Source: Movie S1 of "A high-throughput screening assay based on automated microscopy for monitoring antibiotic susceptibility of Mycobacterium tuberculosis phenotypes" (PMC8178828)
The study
The authors use an automated live-cell imager (IncuCyte S3) to film cultures of two M. tuberculosis phenotypes, planktonic and cording, without host cells in 384-well plates, and test their response to TB drugs.

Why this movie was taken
The imager's software cannot measure one chosen aggregate over time, so a MATLAB script was written to do so. The bacteria are H37Rv expressing GFP from a plasmid (green), over phase contrast (grey), in DMEM with human serum at 37 °C, in a well without antibiotics. The phenotype in this well is not stated. 20x objective; images were taken every 2 h. Main picture: the original field, 0.88 x 0.65 mm, scale bar 200 µm. Upper-left inset: MATLAB segmentation of the chosen aggregate, mask marked in red, with x and y values. Lower-left inset: plot of its area (pixels) against minutes. The clock is at lower right.

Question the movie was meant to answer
Can a single aggregate be followed over time, and what happens to its area and shape?

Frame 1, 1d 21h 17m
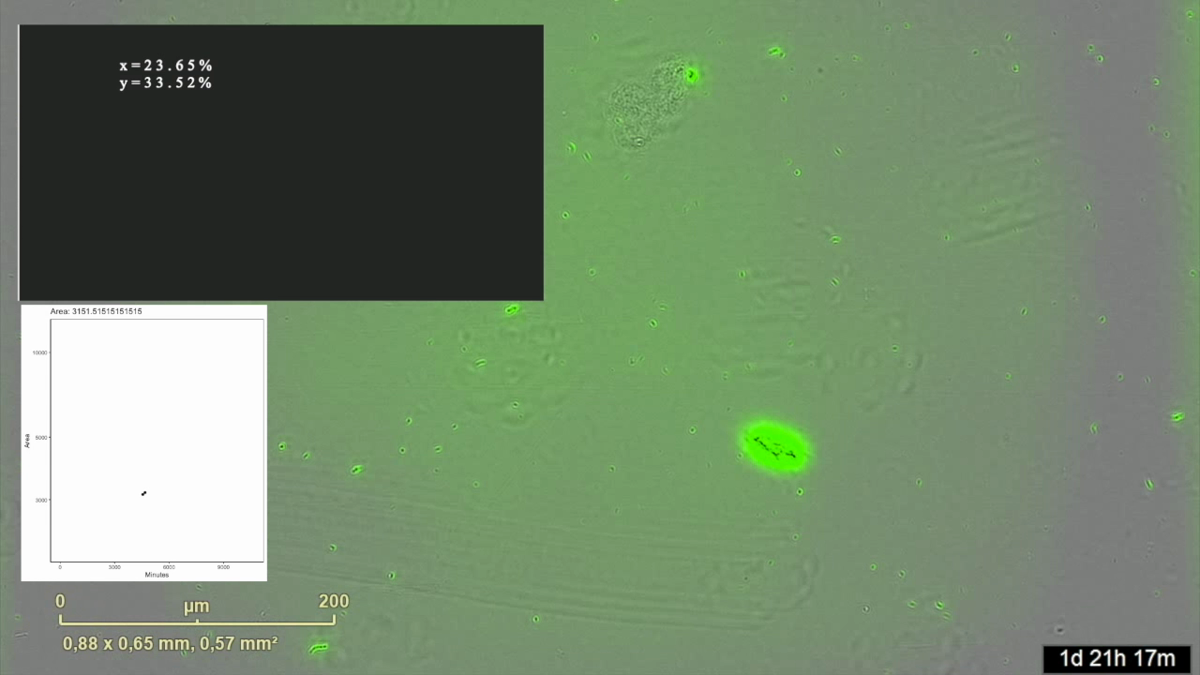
The system is *Mycobacterium tuberculosis* H37Rv growing without host cells or antibiotic. Each bacillus is a non-motile rod that elongates from its poles and, in good culture, typically doubles in roughly a day. Its waxy, mycolic-acid-rich envelope makes sister cells tend to stick together after division. In cording strains, glycolipids such as trehalose dimycolate help hold the rods side by side, so growth builds ropes rather than dispersed cells. Plasmid-borne GFP marks bacteria that have made the protein, though stable GFP can outlast active growth, so it is not a strict viability signal. The experiment asks whether one aggregate can be followed as it adds biomass, and whether it spreads evenly or elongates into a cord.

At almost two days, the population is already split between scattered single bacilli or tiny clumps and one compact aggregate. Dark, wavy phase structure about 35 µm long lies along its axis, probably an early cord of aligned rods. The oval GFP glow around it, about 50 µm long, is probably mostly out-of-focus light and overstates the bacterial edge. The printed area, about 3,150 pixels, should not be taken as the aggregate's size now, because the plot places that value near 4,600 min, more than a day later than the clock. A granular patch elsewhere carries GFP only at its edge and may be debris or non-expressing bacteria.

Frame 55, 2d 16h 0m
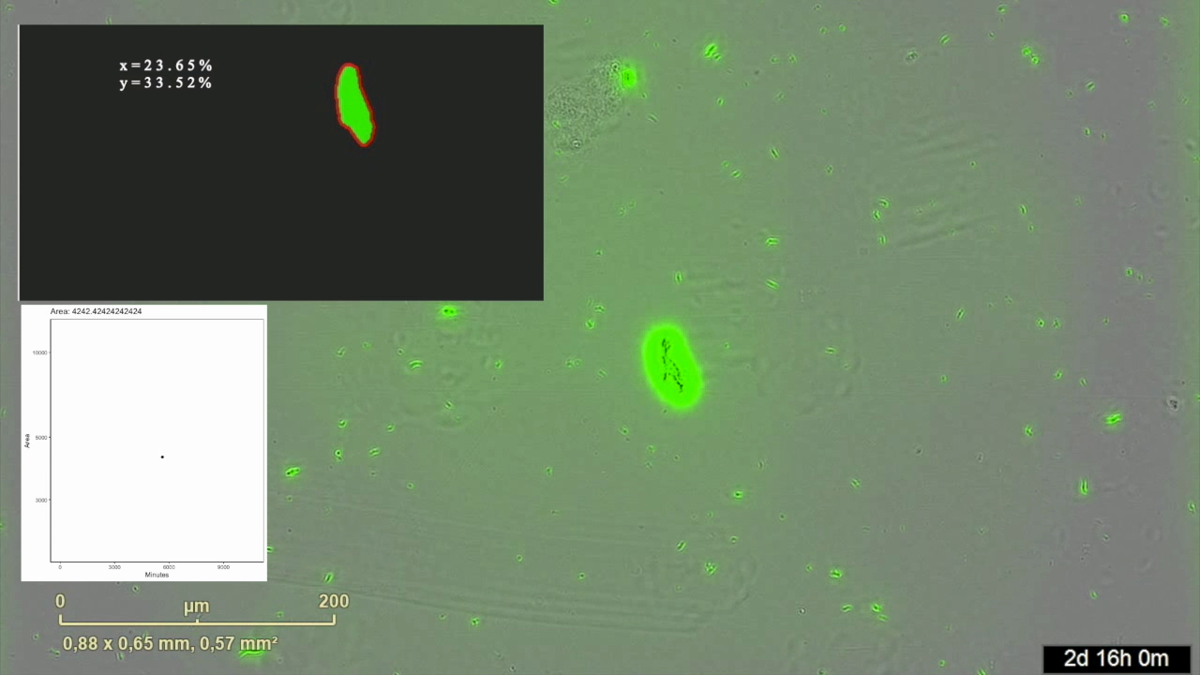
The aggregate is rearranging more than it is spreading. Its mask, which follows the dark, rod-filled core rather than the GFP glow, lengthens from about 36 to 41 µm but narrows from about 13 to 10 µm, so its area stays near 400 µm² after the first image. Sister rods are probably elongating and aligning along one axis while still stuck together, which favours the early-cord reading, although individual rods cannot be resolved. Growth in depth would not show in this view. The printed area rises 35%, but the plot places its latest value more than a day ahead of the clock, so that gain does not describe these images.

The aggregate turns by about 75° in the first two hours, then swings part of the way back, and shifts some 65 µm relative to its neighbours, mostly before 2d 4h. Since the bacilli lack motility, it is probably loosely settled and carried by medium flow or plate movement.

Many scattered bacilli now look longer or paired, consistent with division without separation, though focus may contribute. The granular patch has not expanded, which favours debris.

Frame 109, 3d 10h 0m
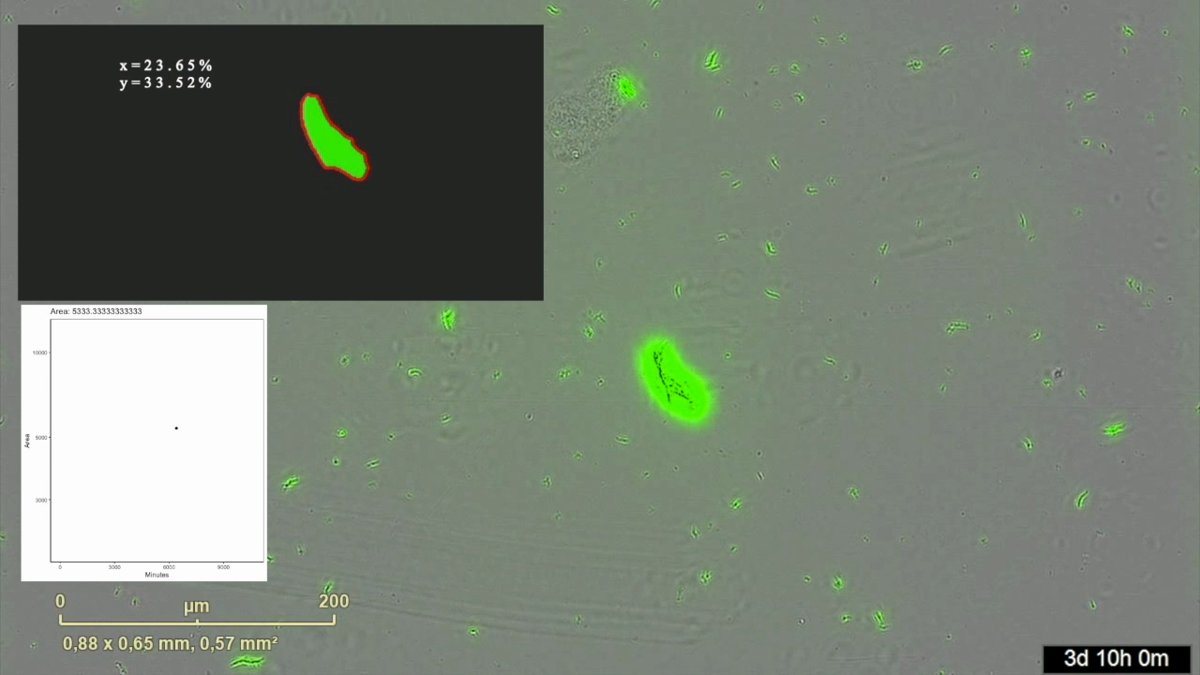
The aggregate is now growing in earnest: over about 18 h its mask area rises by nearly half, from roughly 390 to 570 µm², a doubling time near 30 h. That is not far behind the 23 h median reported for H37Rv microcolony area on solid medium (PMC7263823), and growth in depth is not counted.

It adds both length and width. The mask goes from about 41 to 50 µm long and from about 10 to 11.5 µm wide, bending as it does so, as expected if daughter rods stay aligned along a cord while new bundles also form beside old ones. The dark core now diverges into two strands, perhaps sister bundles buckling apart as rods push lengthwise while still stuck together.

The aggregate has stopped travelling relative to its neighbours, so it has probably settled. It still tilts gradually after a brief swing back, and uneven growth may contribute.

Small neighbours also enlarge: several compact clumps become splayed, multi-rod clusters, supporting division without separation. Background glow fades, so GFP brightness cannot be compared directly. The printed area gains a matching 1,090, but the plot still runs ahead of the clock, so the mask is the better guide.

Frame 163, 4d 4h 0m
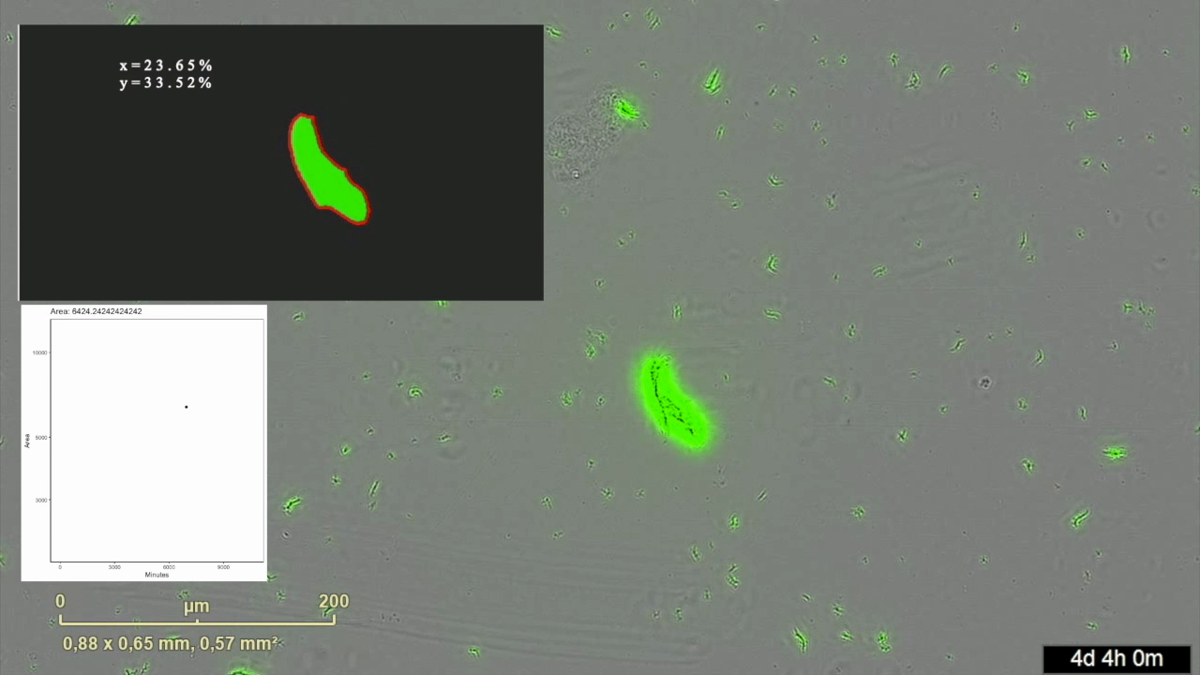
The aggregate continues to grow as a bent cord, lengthening and thickening together. Its mask goes from about 50 to 63 µm long and from about 11.5 to 14 µm wide, so its area rises by half in 18 h, a doubling time near 30-33 h. The dark core extends along it as a more branched network that also spreads sideways. Daughter rods probably stay bound by their waxy envelopes, so growth stretches the bundle while packed rods buckle and lie down beside one another, keeping the cord's proportions. Its position and tilt relative to its neighbours are nearly steady, supporting settling.

The printed area again gains almost exactly 1,090, the same as in the earlier intervals. Such regularity suggests an evenly stepped display value rather than a reading of the current image; the mask itself shows the growth.

Bacilli beside the granular patch form a more splayed cluster, consistent with division without separation. The patch still does not expand. Another small clump near the aggregate appears to move about 25-30 µm relative to stationary neighbours, probably passively because it is weakly attached.

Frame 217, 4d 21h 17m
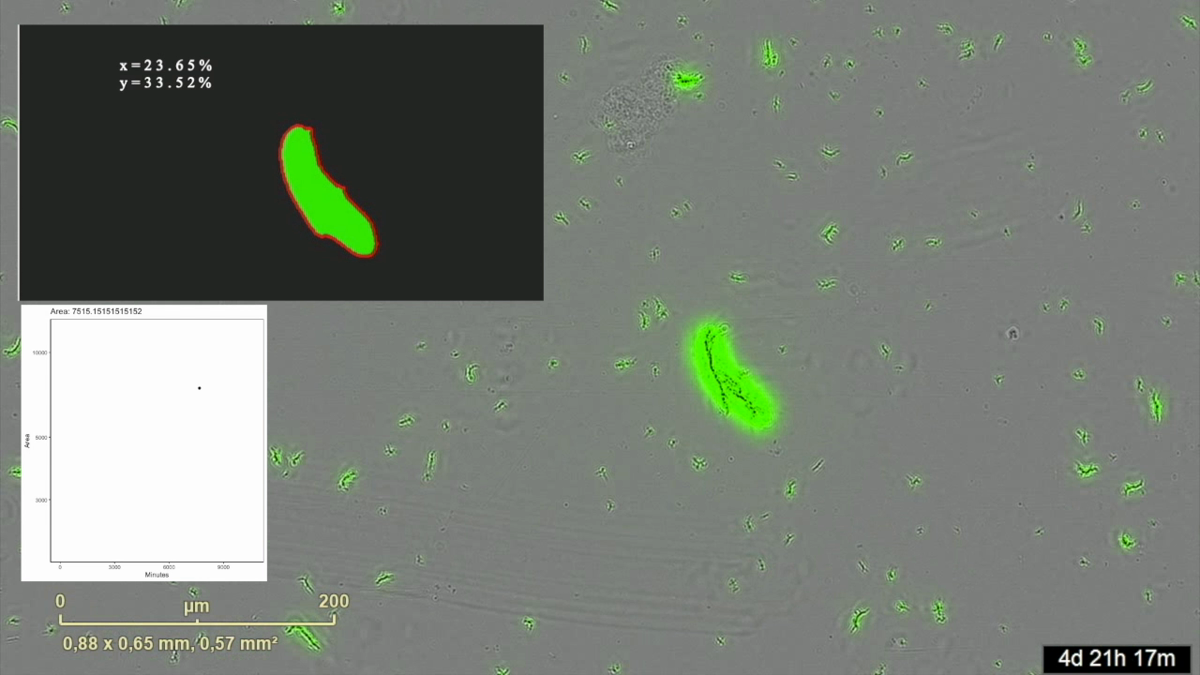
The aggregate keeps growing as a bent cord with nearly constant proportions. Its mask lengthens by about a fifth, to some 77 µm, and widens by about a quarter, to some 17 µm, so its area rises by half in 18 h, again a doubling time near 30 h. The bend and small side bumps persist. The dark core stretches too: two strands spread from one end, and finer folds fill the space between them toward the other. Probably, bundled rods elongate while stuck to their sisters, and lengthwise pressure buckles them apart without freeing them, which thickens the cord as it lengthens. Keeping these contours suggests growth along much of the cord, though addition at its ends cannot be excluded.

Several neighbours repeat this pattern on a smaller scale, becoming curved or paired bundles. Not every larger neighbour grew in place: a splayed multi-rod cluster arrives well to the cord's side between 4d 12h and 4d 16h, and another by 4d 22h. Some neighbours turn, and these movements are probably passive, while the aggregate holds its place and tilt among them. The granular patch stays unchanged.

The printed area again gains about 1,091, so it still does not report the current image.

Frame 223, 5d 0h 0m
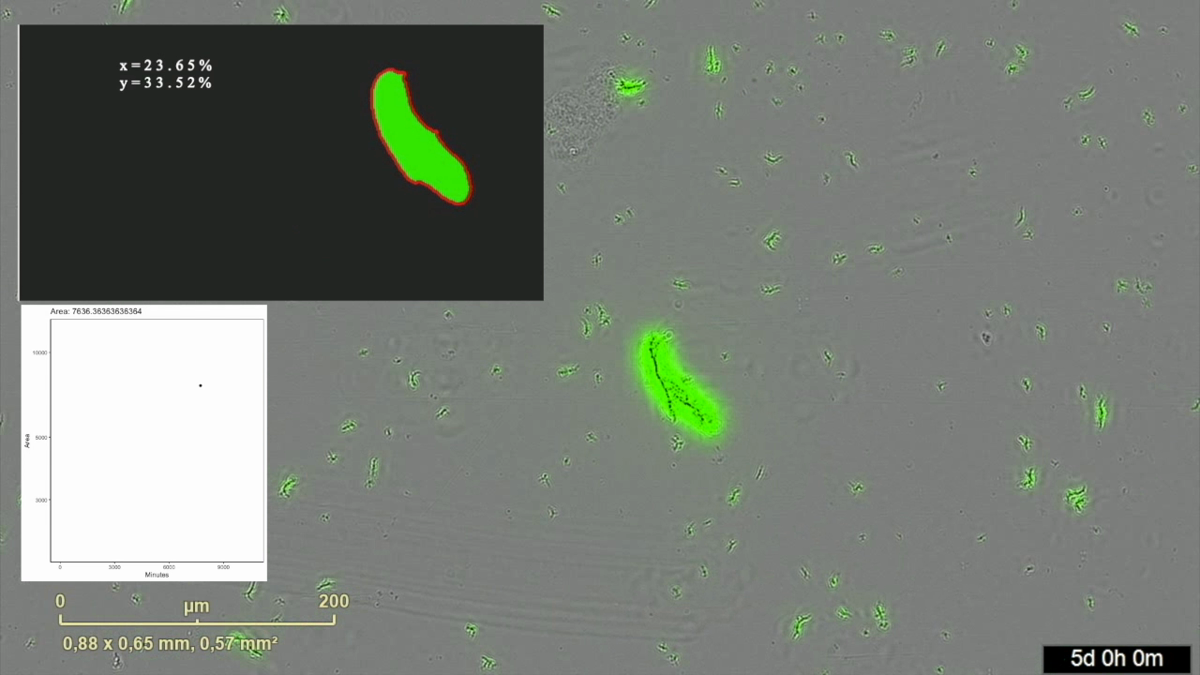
The cord changes little in under three hours, as expected for a bacillus whose doubling typically takes about a day. The mask on show is 2-3% longer and slightly wider, in line with the steady growth before it, although it updates after the image and so belongs to the previous time point. The bend, the side bumps and the dark strands inside all persist, so the daughter rods probably remain bound as they elongate, with no sign of the cord breaking up.

Small clusters move passively. A star-like cluster travels some 25 µm and now lies beside the cord's end, and a fan-shaped cluster well to the cord's side moves about 35 µm to rest against a curved bundle. Both moves are far too fast for polar growth.

The cord, most neighbours and the granular patch shift together by about 40 µm with their spacing kept, so the imager probably repositioned; these bacteria did not travel. One dark speck without GFP moves only about half as far, suggesting loose debris. The mask has moved in a different direction because it is still showing the shift in the preceding image.

The printed area gains 121, one ninth of the earlier repeated gain, strengthening the case for an evenly stepped value.

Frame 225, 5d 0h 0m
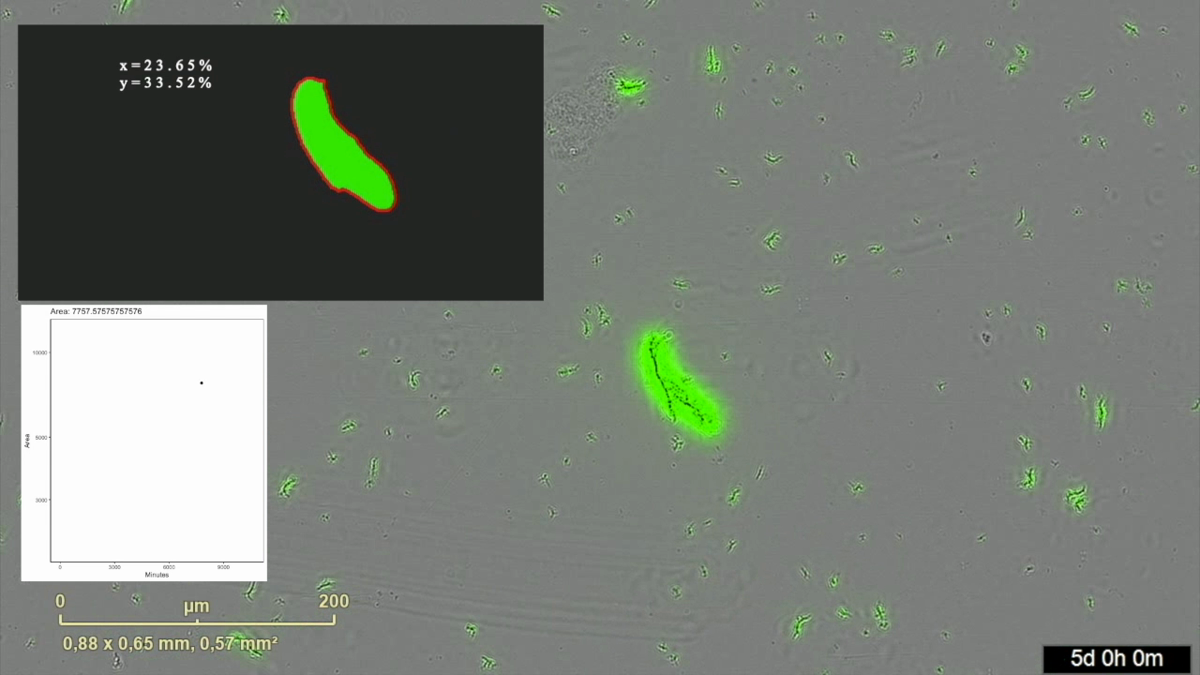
The living system shows no visible change here. The clock is still at five days, and the cord, its dark strands and the neighbouring clusters look the same, so this interval gives no evidence for or against growth, breakup or passive movement.

Only the analysis has advanced. The mask jumps well to one side while the imaged cord stays put, by the distance and in the direction expected, at the inset's magnification, from the shift of the field already present in the last image. It is therefore catching up with repositioning, not with bacterial movement, and it does follow this cord, with a delay. Its length, width and bend are nearly unchanged, and one small side bump flattens, probably because the segmentation threshold caught the GFP edge differently. The size change described in the last note belongs to the image before it.

The printed area still rises by 121, to 7,758 pixels, with no new image. The values quoted so far are close to whole multiples of 121.2, so they probably come from an evenly spaced ramp. The mask, whose own size has grown over days, remains the real evidence of growth.

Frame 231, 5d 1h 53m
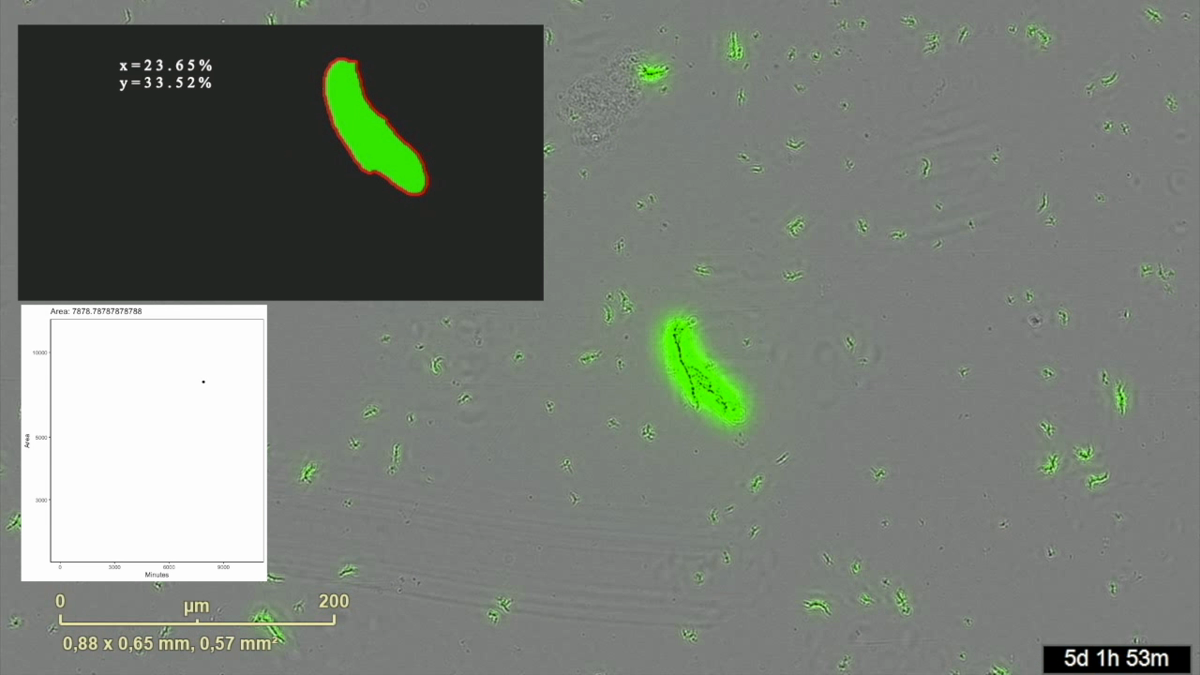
The cord holds together without measurable growth, as expected when under two hours is only a small part of a typical one-day *M. tuberculosis* doubling. Its bend and internal dark strands persist, and the mask area rises by only about 1%, within flicker. The daughter rods therefore probably remain bound by their envelopes; slow elongation may continue, but this interval cannot show it.

The bacterial events are passive movements of smaller clusters. The star-like cluster that lay beside the cord's end is now some 35-40 µm away from there, so closeness to the cord did not bring lasting adhesion. The fan-shaped cluster resting against a curved bundle has left it and lies about 27 µm away, with both keeping their multi-rod form. Polar growth is far too slow for either step, so medium flow or plate movement probably carried weakly attached clusters.

The cord, most neighbours and the granular patch shift together by roughly 20 µm with their spacing kept, again favouring repositioning. The GFP-negative speck moves farther than they do, supporting loose debris. The mask follows later in the same direction, as expected from its delay, and the printed area rises by another 121, still matching the even ramp.

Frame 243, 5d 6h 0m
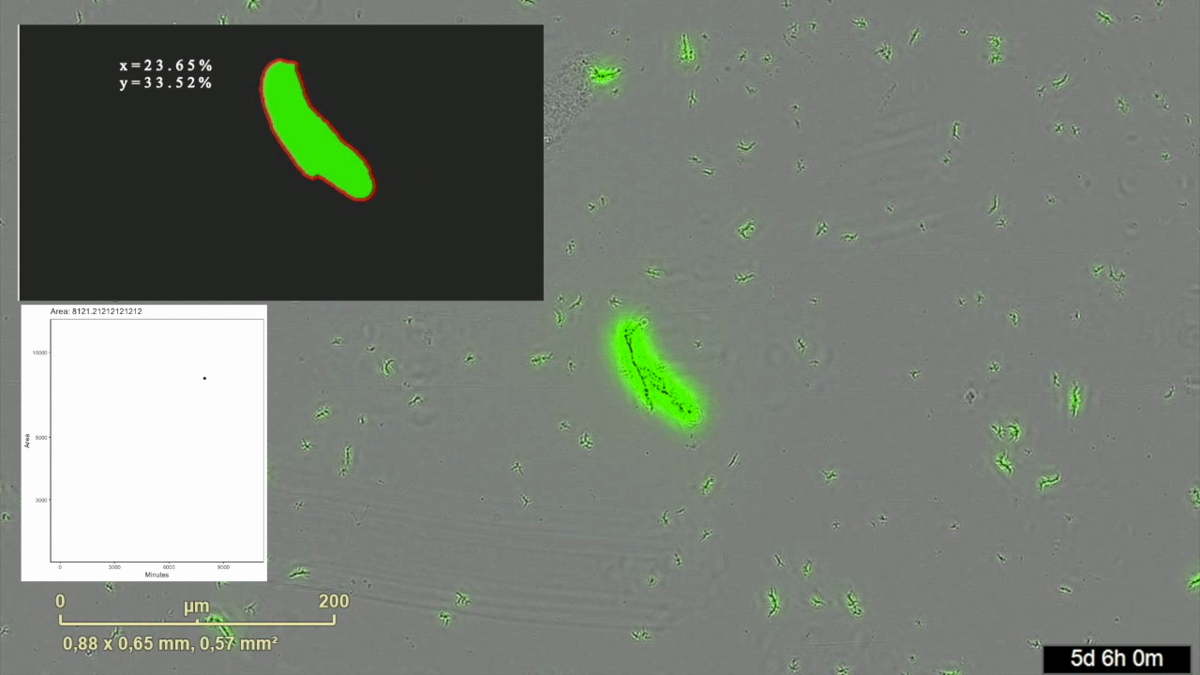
The cord holds together and is probably still growing. Over four hours its mask becomes about 5-6% longer and a similar fraction wider, so its area rises by about 12%. That is above segmentation flicker and fits the earlier trend, although the GFP outline, blurred by glow, shows no clear lengthening. The bend and dark strands persist and no bacilli visibly leave the cord, as expected if daughter rods stay bound by their envelopes.

Smaller groups are less secure. Near the cord's blunter end, a compact group of bundles divides by 5d 6h: a slim bundle stays in place while a small multi-rod cluster appears about 25 µm away, close to the cord's tip. It was probably part of that group, either a daughter cluster or one that had lodged there. The fan-shaped cluster also moves again, some 26 µm, and by 5d 4h rests beside another small cluster.

The cord, most neighbours and the granular patch shift together by about 35 µm, again favouring repositioning. The GFP-negative speck travels about 50 µm relative to them, mostly before 5d 4h, so it is probably drifting debris.

The mask follows the field's shift, although the printed x and y values stay fixed. The printed area adds two further steps of 121.21, which equals 12,000/99, pointing to a 100-point ramp rather than measured biomass.

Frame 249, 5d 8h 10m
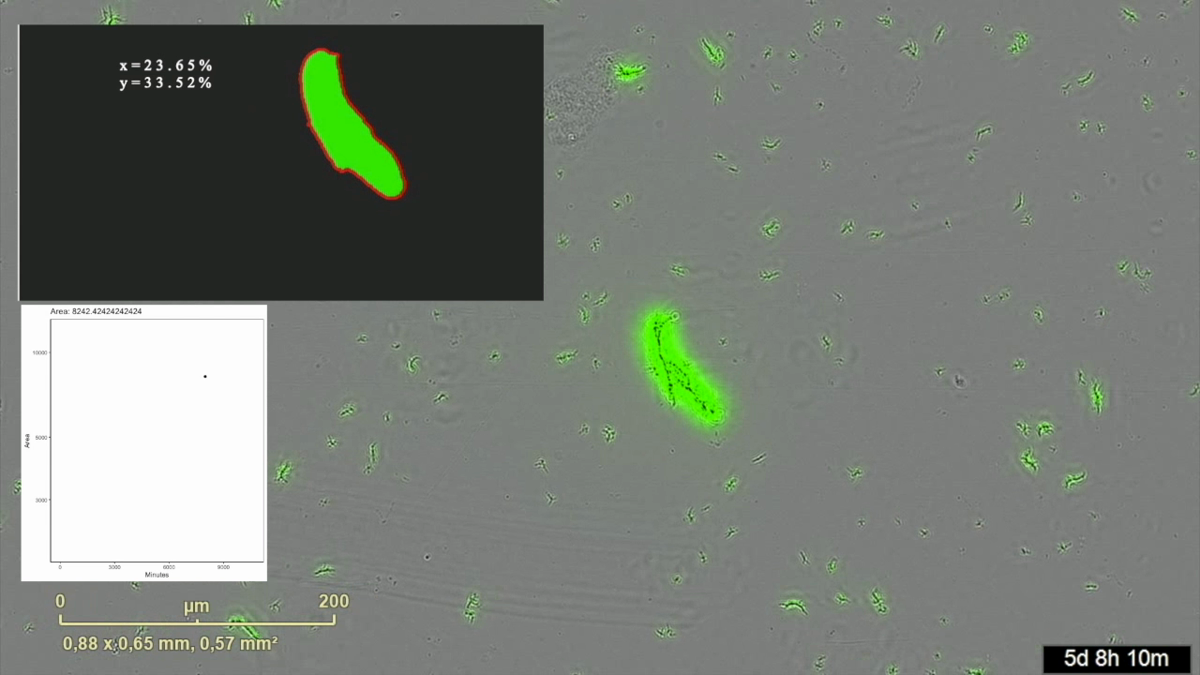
The cord stays intact, and the main event is passive turning rather than visible growth. The mask steepens by about 4° while its length changes by only 1–2%, within segmentation flicker, and the cord in the field appears to tilt the same way. Several smaller clusters swing further: the tall one near the granular patch leans over, and one below the cord turns from upright to nearly flat. *M. tuberculosis* has no flagella, and sister rods cannot turn a clump this fast by slow polar growth, so medium flow or plate handling probably pivoted clusters that are only weakly attached. Their multi-rod shapes survive, suggesting that the bacilli hold each other more firmly than they hold the well floor.

Most neighbours and the granular patch share a shift of about 18 µm, again consistent with repositioning. The GFP-negative speck lags by some 30 µm, supporting loose debris.

The mask updates after the field, as before, and area rises by the same 121 to 8,242, so it still says nothing about biomass.

